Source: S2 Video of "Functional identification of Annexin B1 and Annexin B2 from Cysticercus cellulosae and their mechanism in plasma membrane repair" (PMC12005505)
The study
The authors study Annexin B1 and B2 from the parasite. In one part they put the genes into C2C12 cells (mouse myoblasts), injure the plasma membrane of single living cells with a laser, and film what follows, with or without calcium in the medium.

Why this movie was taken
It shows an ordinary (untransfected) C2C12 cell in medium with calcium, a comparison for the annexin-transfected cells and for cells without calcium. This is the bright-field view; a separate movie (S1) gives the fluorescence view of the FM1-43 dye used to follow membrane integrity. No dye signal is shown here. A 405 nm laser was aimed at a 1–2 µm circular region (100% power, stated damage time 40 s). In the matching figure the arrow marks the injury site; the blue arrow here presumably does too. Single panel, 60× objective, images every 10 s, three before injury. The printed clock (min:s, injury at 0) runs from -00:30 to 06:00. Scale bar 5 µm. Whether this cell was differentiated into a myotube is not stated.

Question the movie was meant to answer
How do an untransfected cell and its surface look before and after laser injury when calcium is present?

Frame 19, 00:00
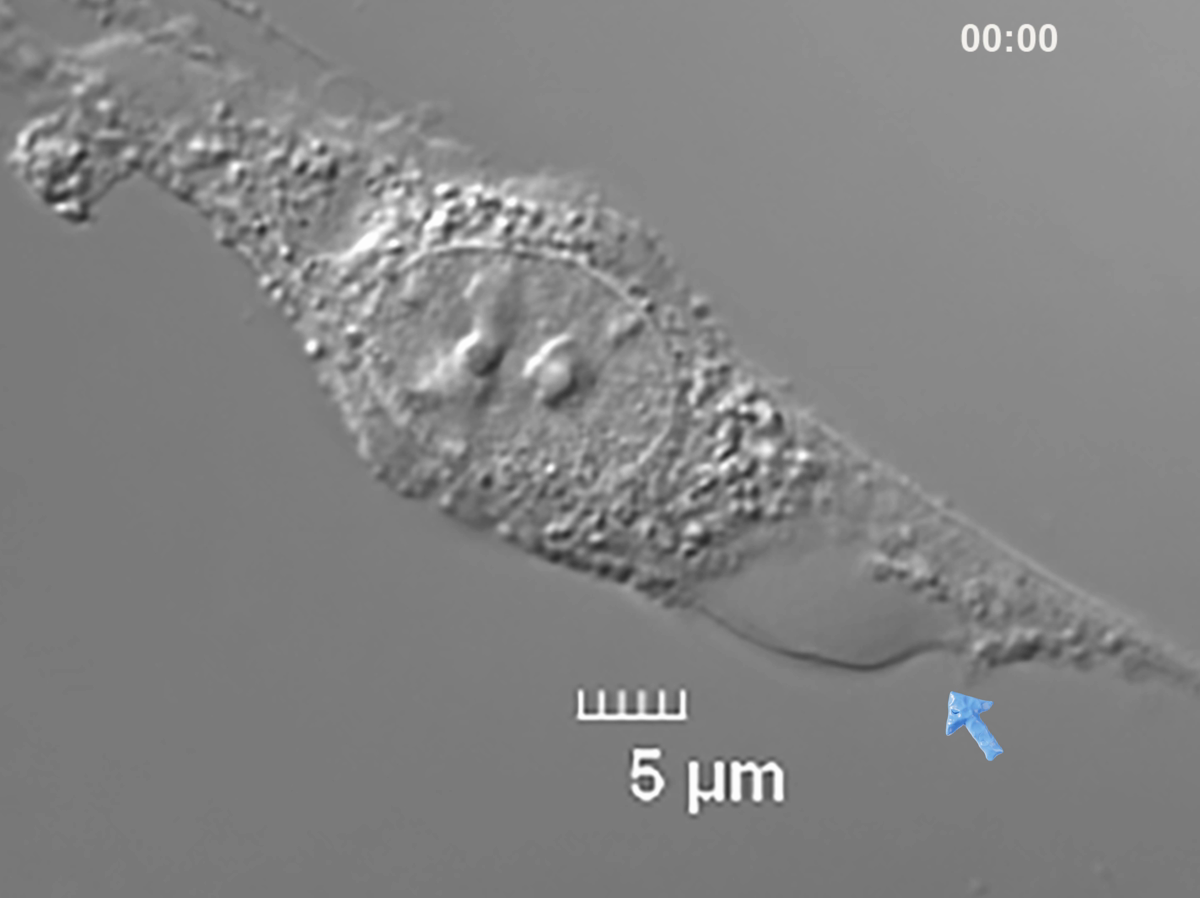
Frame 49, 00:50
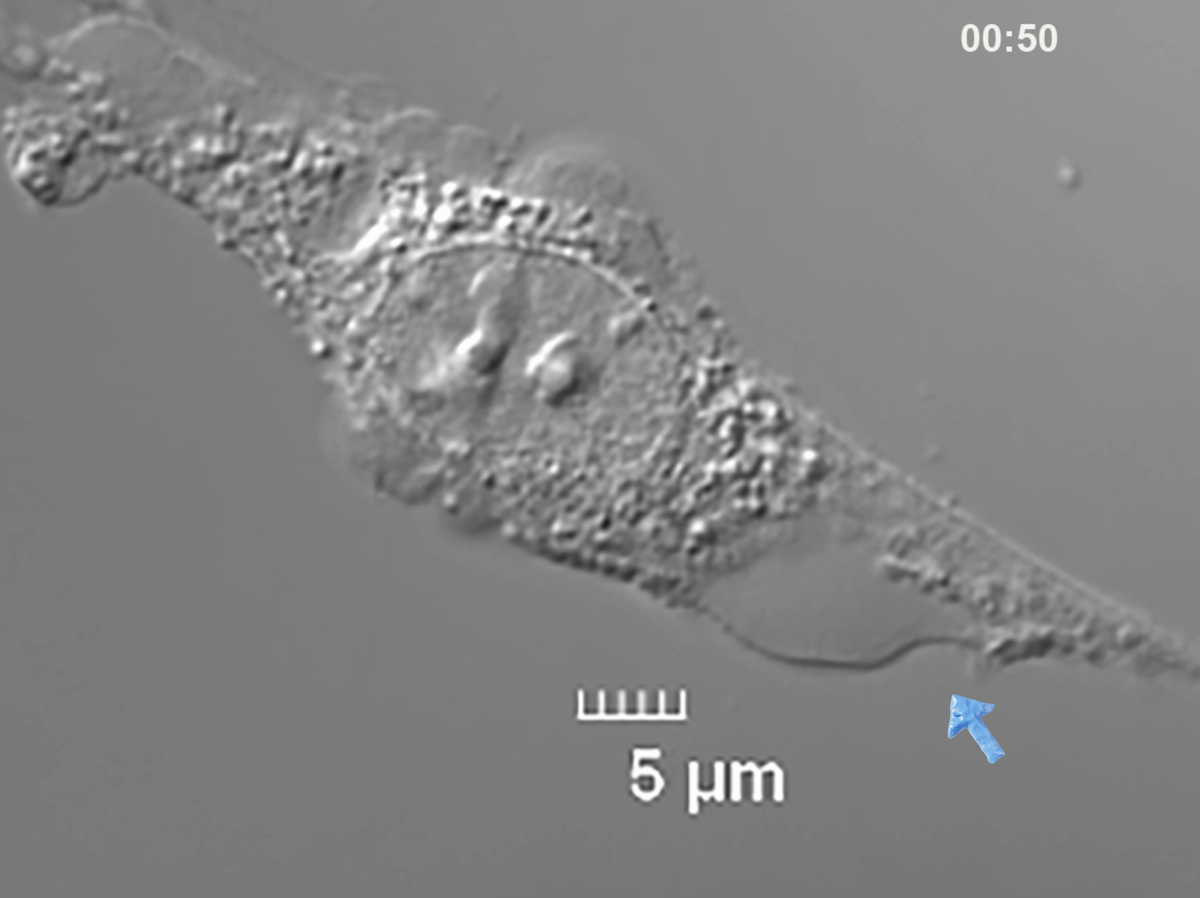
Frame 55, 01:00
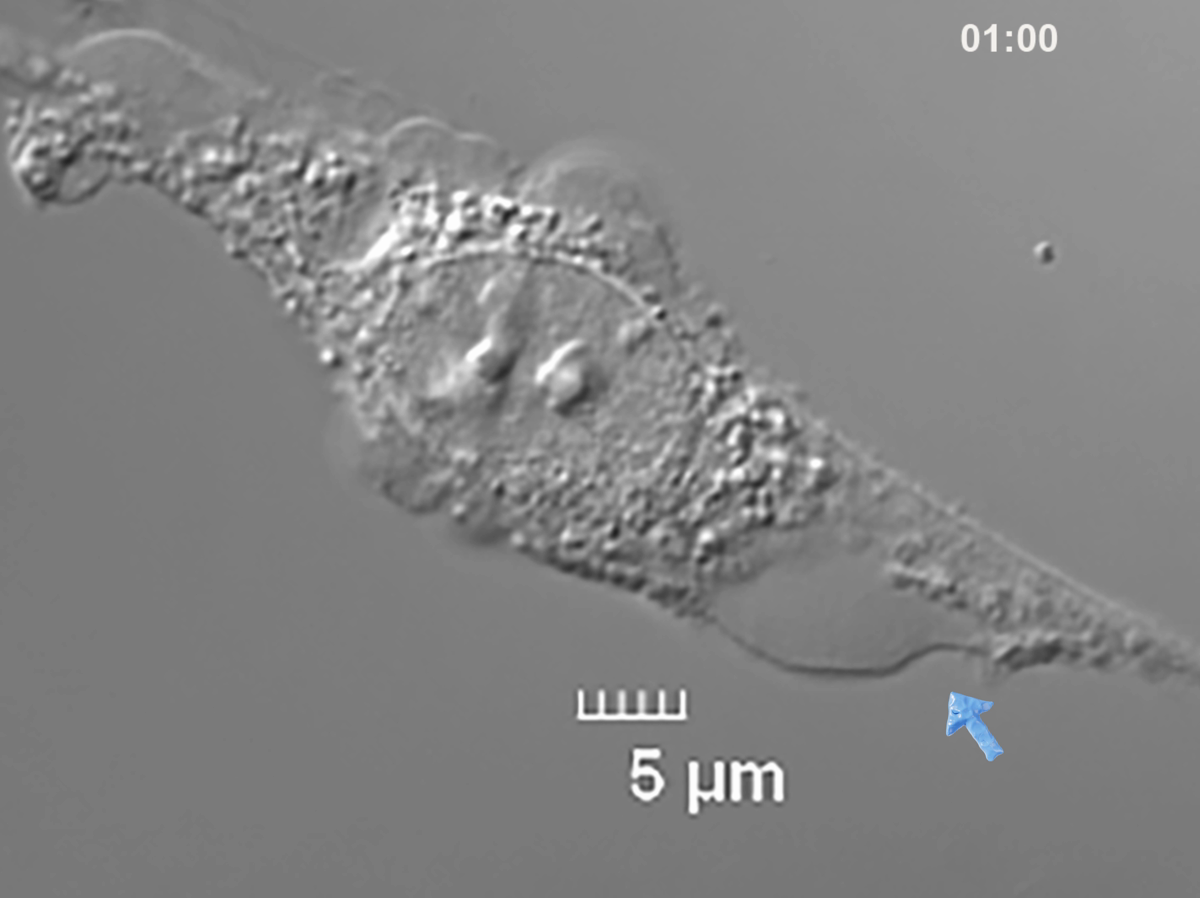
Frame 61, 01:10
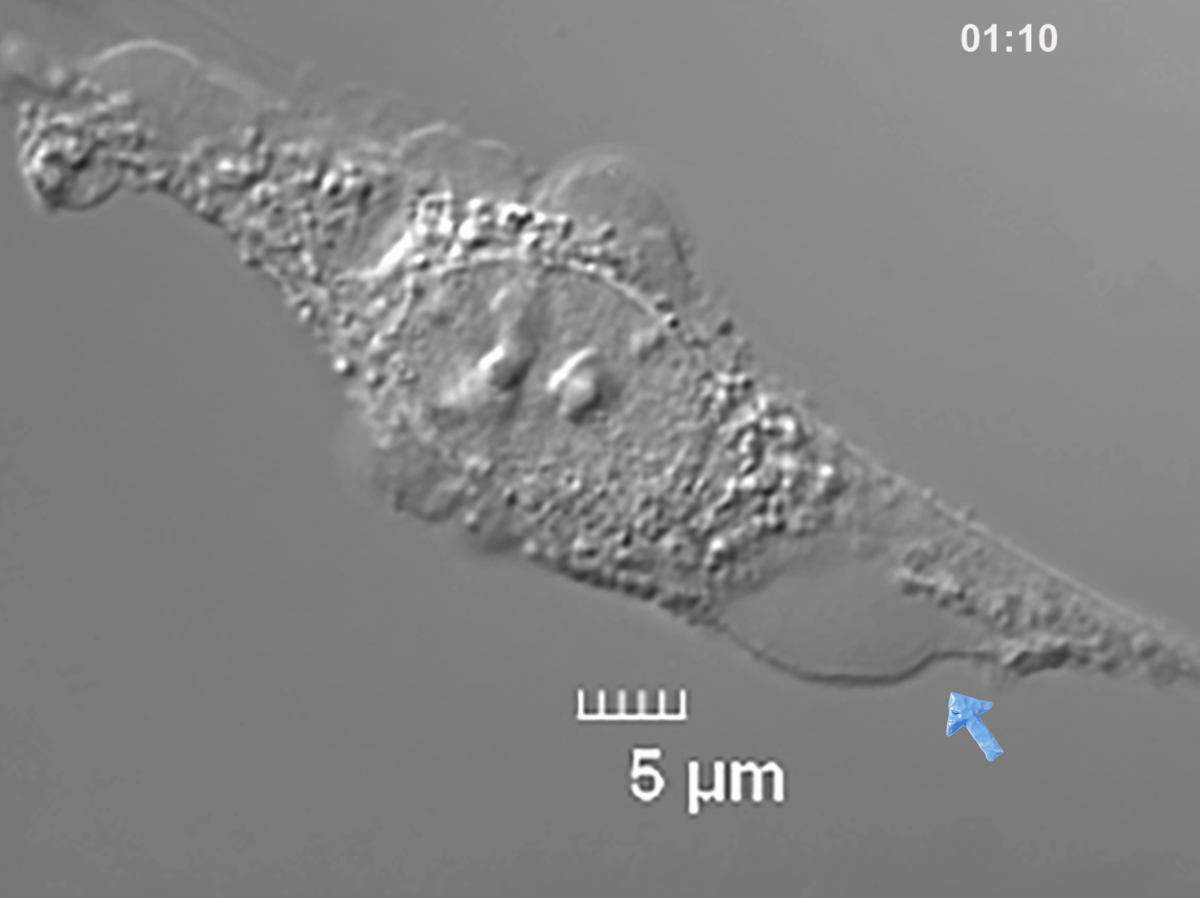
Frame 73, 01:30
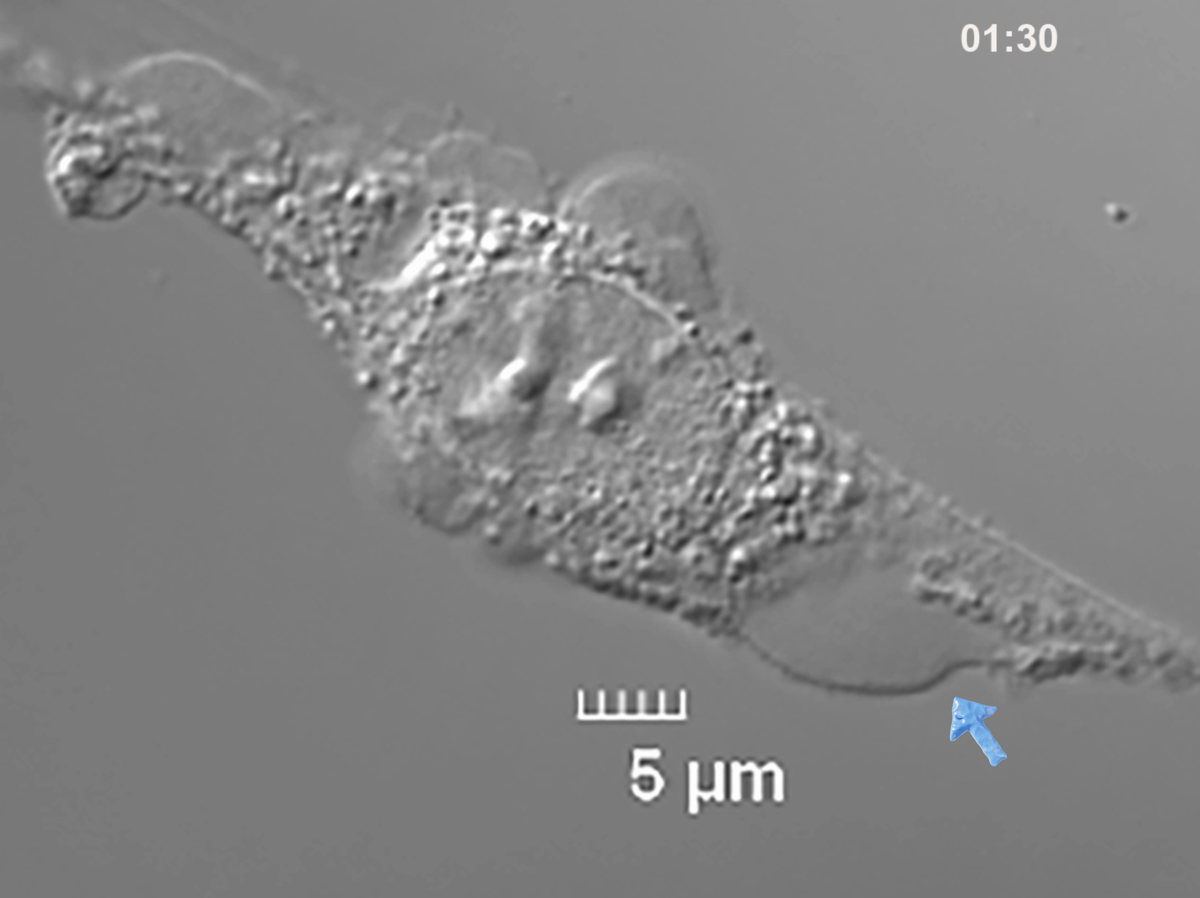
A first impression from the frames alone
Blebbing spares the wound-side stretch and occurs around and beyond the nucleus. Seen: all clear new domes (above the nucleus, its smaller neighbour, the opposite flank and the far process) form around the nucleus or beyond it. The long margin between nucleus and arrow stays straight and bleb-free to 06:00, and the dome already at the wound sinks instead of swelling. Established: blebs need pressure plus weakened membrane-cortex attachment, and cytoplasm can sustain pressure differences over short times. Inference: the hole may vent pressure locally while distant regions still swell. High calcium near the wound could instead stiffen or crosslink the cortex there. If calcium spreading from the wound simply weakened attachment, the nearest membrane would be expected to bleb first, which is not what happens.

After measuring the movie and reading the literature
Laser-wounded cell bulges mainly far from the wound
In one laser-wounded mouse muscle-precursor cell, three new membrane bulges grew around the nucleus about 28-34 µm from the wound while the straight edges nearer the wound formed none, and a bulge already beside the wound first dented, refilled and then shrank again.

The claim is that blebs, membrane bulges lifted off the cortex, spare the stretch near a laser wound because the hole vents pressure. The deciding tests, moving the wound, more cells of this kind, and pressure or calcium readouts, cannot be run here. The cause is therefore untested. One of four bright-field cells shows clear large new remote blebs; zero of the three others do.

In this one cell the core pattern is real. Three of four named domes are new. Fixed on the nucleus, the main bleb, about 28 µm from the wound, rises from 2.0 µm before injury to 3.4 µm in the first post-laser image and about 5 µm by one minute; a neighbour about 34 µm away and an out-of-focus flank bleb also grow. The straight upper margin 7-12 µm from the wound moves a few tenths of a micrometre, with isolated tracking spikes, and forms no dome; the lower margin stays flat in the kymograph.

Three parts need correcting. The far-process dome has a membrane line before injury. The arrow lies at the foot of a bulge that predates injury. That bulge does not simply sink: its area is 13.2 µm² before, 8.7 at the wound, 9-10 for a minute, 14.0 by 180 s and 10.5 at 360 s. The first step is weak because one anchor changed.

The refill argues against venting as the reason for six flat minutes, though a brief loss in the first minute fits. Published depressurisation predicts suppression only about 1.5 µm from an opening. Calcium weakening is not excluded, since calcium can cross the cell in seconds and a landmark jump hints at an unseen interval. I favour ordinary injury blebbing at locally susceptible sites, at about 45%. Against it, cell shortening comes after the fast bleb growth, and distance is confounded with cell region. Sharpness also rises about 20% early, so focus may contribute.

Dye in the bar nearest the wound levels off at about 90 s, perhaps by saturation, but perinuclear dye keeps rising to 360 s, so sealing is not shown.

The paper's Fig 6C shows the domes unlabelled; Fig 7 plots dye only; text and both supplements, searched by keyword, do not mention them. The nearest opened paper, PMC13008352, already shows blebbing persisting despite local pressure loss. What is left is a one-cell map and the wound-side dent and refill.

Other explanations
1. Local venting at the hole while distant pressure persists (about 25%). For: the dome by the hole is dented at 0-90 s, when the main bleb grows fastest. Against: it refills by 180 s, so venting alone does not explain a stretch flat to 06:00; published suppression zone is predicted at about 1.5 µm with no spatial inhibition seen in M2 cells, versus 7-18 µm here; a direct laser dent also fits.
2. Calcium stiffening or crosslinking near the wound (about 10%). For: dye-reporting change starts on the wound side. Against: no calcium or cortex data; the dome stays deformable.
3. Off-plane blebs or a focus change (about 20%). For: the flank bleb is out of focus; sharpness rises about 20% to 01:40 and texture changes at 0 s; one dome predates injury. Against: the main bleb has a continuous moving edge over about 2 min.
4. Calcium weakening attachment is not excluded by the lack of near-first blebs: ions can cross 30 µm in seconds (established order of magnitude), faster than 10 s sampling plus the laser gap. It can be part of the best explanation.

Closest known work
PMC13008352 (eLife 2026; passages opened), nearest: cells hold pressure gradients for minutes; local depressurisation did not spatially inhibit blebbing in M2 cells, and the model limits suppression to about 1.5 µm; laser ablation of cortex gives a bleb at the ablated site. Same: local opening or pressure loss with blebbing elsewhere. Differs: pipette or cortex ablation, not a membrane wound. Left as new: only the map of 3 new remote domes and the dent-refill of a wound-side dome, in one cell.
Abstracts only, not opened: PMC7817837 (calcium rises in expanding blebs), PMC5532237 (geometry predicts Dictyostelium bleb sites), PMC5709380 (bleb size set by pressure and weakened cortex), PMC10831942 and PMC3776555 (wounded muscle cells, repair).
None of 9 searches returned a map of bleb sites against distance from a wound; titles and abstracts of open papers only.

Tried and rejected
Gradient segmentation failed on faint domes, so kymographs were used. Left-clump tracking was unreliable early (NCC 0.6-0.8), so far-side shortening is not claimed; the lowedge tracker stuck at +23 px (probably the scale bar) and was dropped. In a check the line labelled 'A above nuc' missed the main bleb and 'B neighbour' crosses it; relabelled in a check. Dome depth in the nucleus frame suggested continued sinking; with local anchors it refills, so much of that is arm movement. I dropped my earlier statement that sharpness was stable during growth (a check shows a rise of about 20%) and that shortening supports contraction as the driver (a check shows it comes later). No dye above display level in the remote blebs, but the display is clipped to black, so this is not evidence of intact membrane.

